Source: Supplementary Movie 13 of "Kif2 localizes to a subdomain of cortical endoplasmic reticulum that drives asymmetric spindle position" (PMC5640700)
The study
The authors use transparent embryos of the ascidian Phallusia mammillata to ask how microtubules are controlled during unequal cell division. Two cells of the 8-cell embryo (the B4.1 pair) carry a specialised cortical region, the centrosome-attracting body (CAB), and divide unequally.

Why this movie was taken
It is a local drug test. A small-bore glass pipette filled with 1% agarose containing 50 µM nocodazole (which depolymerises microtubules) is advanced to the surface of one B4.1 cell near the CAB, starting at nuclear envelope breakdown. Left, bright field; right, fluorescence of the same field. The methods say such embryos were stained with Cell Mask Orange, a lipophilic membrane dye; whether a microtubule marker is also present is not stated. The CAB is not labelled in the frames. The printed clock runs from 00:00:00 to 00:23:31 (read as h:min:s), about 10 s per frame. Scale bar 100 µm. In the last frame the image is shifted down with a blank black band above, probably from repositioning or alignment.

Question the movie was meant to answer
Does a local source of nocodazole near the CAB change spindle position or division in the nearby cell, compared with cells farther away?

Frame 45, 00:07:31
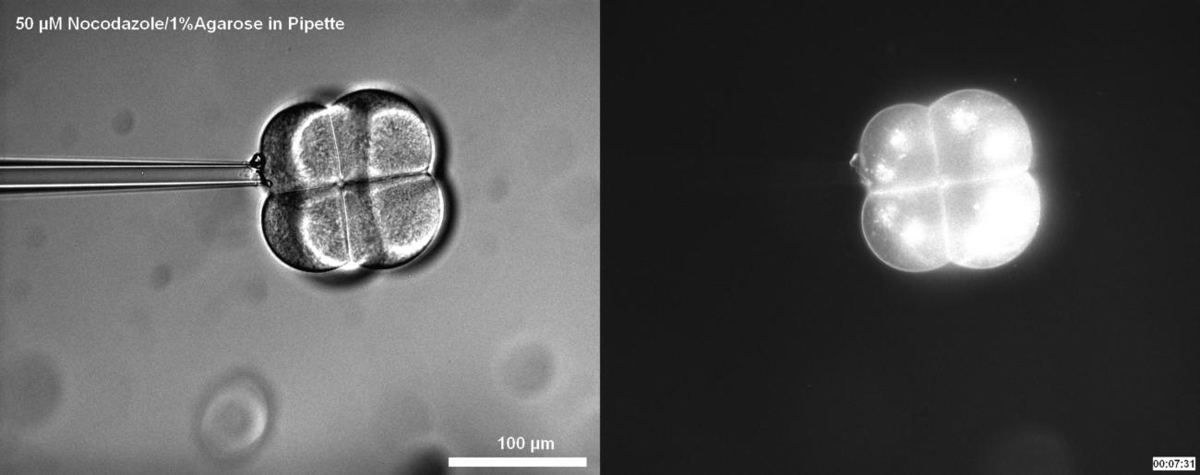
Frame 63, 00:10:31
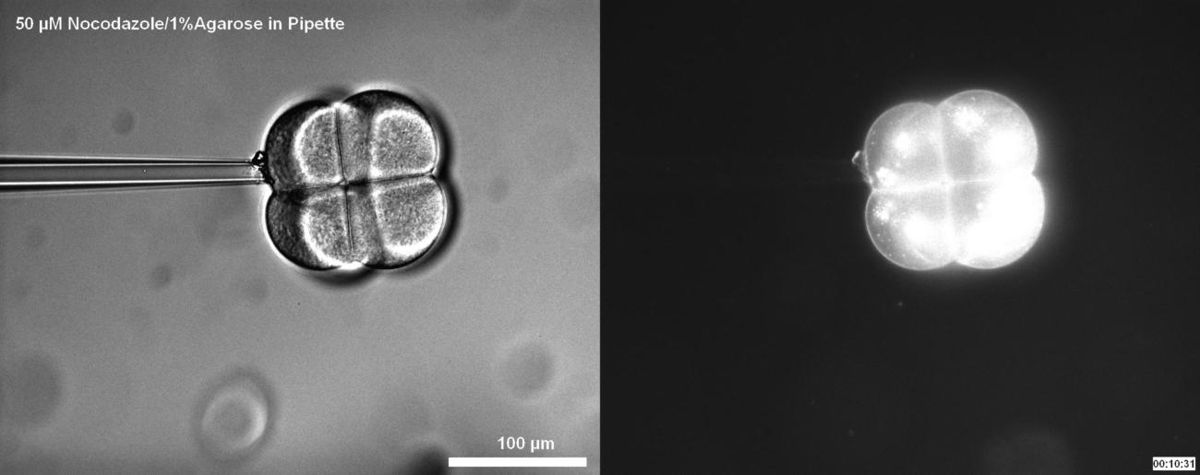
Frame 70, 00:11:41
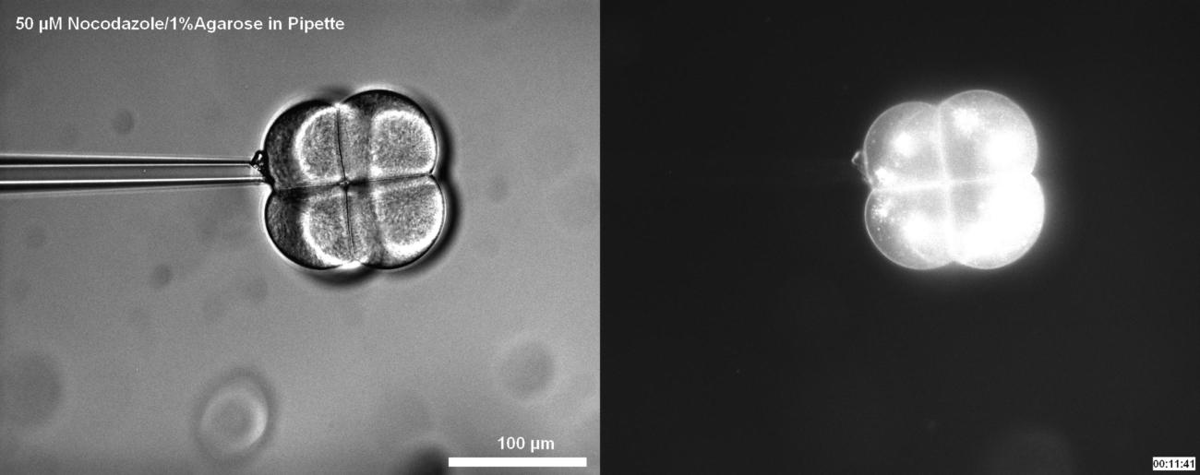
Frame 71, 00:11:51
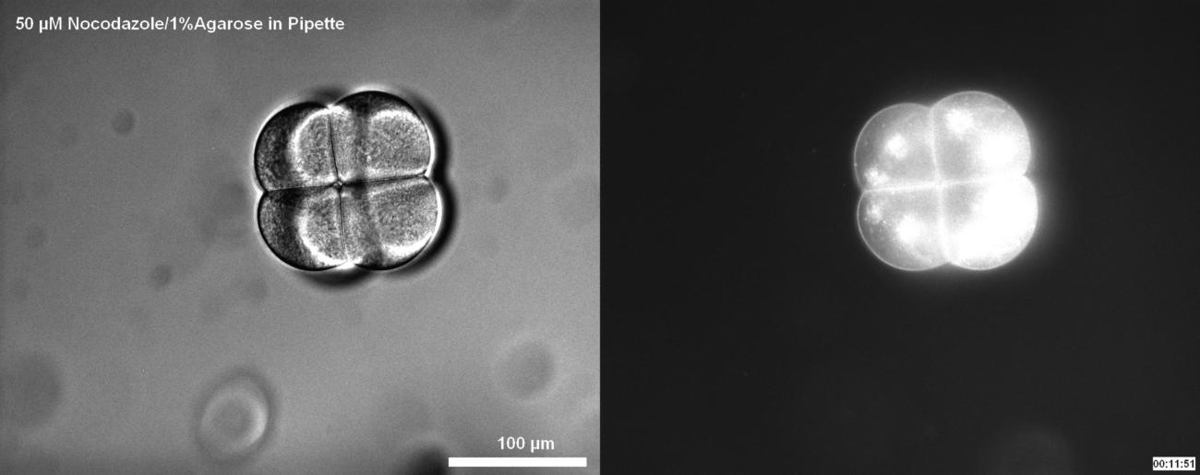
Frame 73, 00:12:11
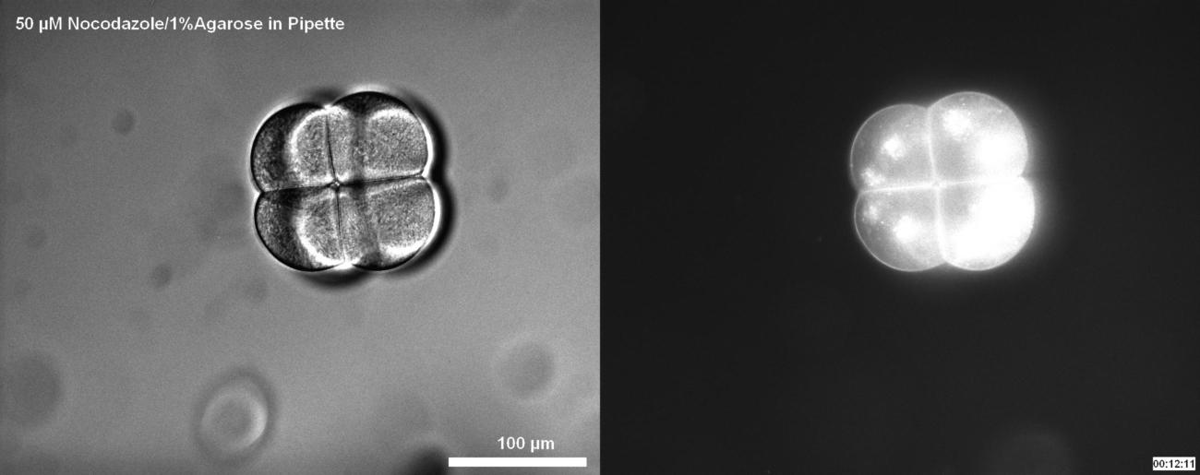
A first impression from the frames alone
The exposed spindle moves toward the microtubule-depolymerising source, earlier and closer than its sister, and stays there after release. Seen in the frames: the dye-positive cluster at the posterior pole of the exposed cell closes on the posterior midline corner to about 14 µm by 10:31, with the anterior cluster following by about 3 µm. The sister's pole is still at about 22 µm then and only reaches 18-19 µm later. When the pipette leaves at 11:51 the cortex rebounds but the pole does not, so the dent did not create its position. Established knowledge: loss of cortical pulling alone should let a pole recede. Inference: shortening astral microtubules near one cortex can bring that pole closer, by reducing pushing or by letting attached microtubules shrink under load. A CAB that locally promotes microtubule shortening would then position the spindle in a way that the drug imitates or adds to. The caveats are one embryo, a starting difference of about 3 µm, a CAB-directed movement in the same direction, and no drug-free pipette.

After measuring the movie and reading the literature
Drug near attracting patch brings spindle pole closer
In the one embryo filmed, the spindle pole of the cell touched by a microtubule-dissolving drug ends a few micrometres closer to the midline than in its untouched sister, a result the paper already reports, and the pole does not move nearer to the drug pipette itself.

First, what went against the finding or could not be run. No drug-free pipette, microtubule marker or 3D view exists for this movie, so cause is untested here; it is one exposed cell and one sister. The pole does not approach the visible pipette tip: their distance is 24.6±0.5 µm throughout contact, though drug contact may extend along the cortex. It is not earlier: before frame 30 the sister approaches the midline faster, 9.1 against 4.0 µm per 100 frames. And the two poles are equally far from the nearest free cell edge, 14.0 and 13.5 µm at frame 70.

What is seen is a pole that ends nearer the posterior midline, where the centrosome-attracting body (CAB) lies. Midline distances for exposed and sister poles are 17.7 and 19.3 µm at frame 30, and 10.2 and 15.9 at frame 70. Over those frames the exposed pole closes 2.5 times faster. Corner distances read by eye are 24.7/26.5 µm at frame 5 and 12.6/16.8 at frame 70. So a gap of about 2 µm becomes 4-5.5 µm, and it does not close when the pipette leaves. In two undrugged embryos sisters differ by up to about 2, perhaps 3 µm, so this single embryo is suggestive rather than decisive.

The source paper supplies the replication. The movie legend points to this exaggerated movement. Fig. 6b shows this embryo and plots 10.5 µm with the pipette (n=16) against 15.2 µm without (n=32), with no effect of DMSO pipettes and 11.7 µm after combretastatin uncaging. Supplementary Fig. 8 tests a cell without a CAB: the near pole moves away from the pipette, from 19.2 to 22.8 µm from the midline (n=6). That meets one of the reader's own refutation conditions. In a CAB-free zygote the near aster dims but does not approach the pipette (1 of 1).

The reading that survives is the authors': astral polymerisation opposes a CAB-directed pull, and removing it lets the pole travel further. I put this at about 75%, mostly on their series; ordinary sister variation could explain this embryo alone, about 17%. Loss of pushing and shrinkage under load cannot be told apart. The nearest paper beyond the source that I opened, PMC8691831, shows CAB pulling but no local drug. Only the time course and the flat pole-to-tip distance are left as new, in one embryo. Interest is low.

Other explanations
(1) Ordinary sister difference, the 2 µm head start, and tilt or focus, for this embryo alone: about 17%. For: undrugged sisters differ by up to about 2, perhaps 3 µm; net gain over the start is only 2.5-3.5 µm; nearest-edge distances are equal. Against: 2.5-fold faster midline approach over f30-70, before the refocus, and the paper's n=16 v 32. (2) Contact or dent: about 5%. For: the pipette deforms the cell and no DMSO movie is available. Against: the paper's DMSO still and statement; position held after release. (3) General attraction to a nocodazole source: about 3%. Against: A4.1 poles move away (n=6), flat pole-tip distance and Movie 12. Within the preferred account, loss of pushing and shrinkage under load cannot be separated by any data here.

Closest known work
PMC5640700 (opened; source): same embryo, same claim, with replicates and controls; it gives end-points rather than a time course. PMC8691831 (opened, passages): same species; the CAB pulls on the spindle, and nocodazole abolishes the membrane invaginations that mark pulling sites; whole-embryo drug at the 4-cell stage, no local pipette. C. elegans work cited by the source (ref. 28, known only through a check, not opened): a beta-tubulin mutant enhances posterior displacement and Taxol removes pulling. PMC2924899 and PMC5319837: abstracts only, not opened. Left as new: only the time course and the flat pole-tip distance in one embryo.

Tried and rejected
Motion toward source: rejected, flat pole-tip distance. Earlier approach: rejected, sister faster in f5-30. Closer to the cortex in general: rejected, nearest-edge distance equal. Whole spindle following: excess about 1.5 µm, within error. Attraction in a CAB-free zygote: none seen, 1 of 1. My first statement that Movie 2 sisters differ by about 3.5 µm was withdrawn after measurement (0-1.6 µm). Could not be run: drug-free pipette, microtubule marker, 3D tracking. Automated corners unreliable by several px. Repeated-frame and saturation checks; searches in checks.

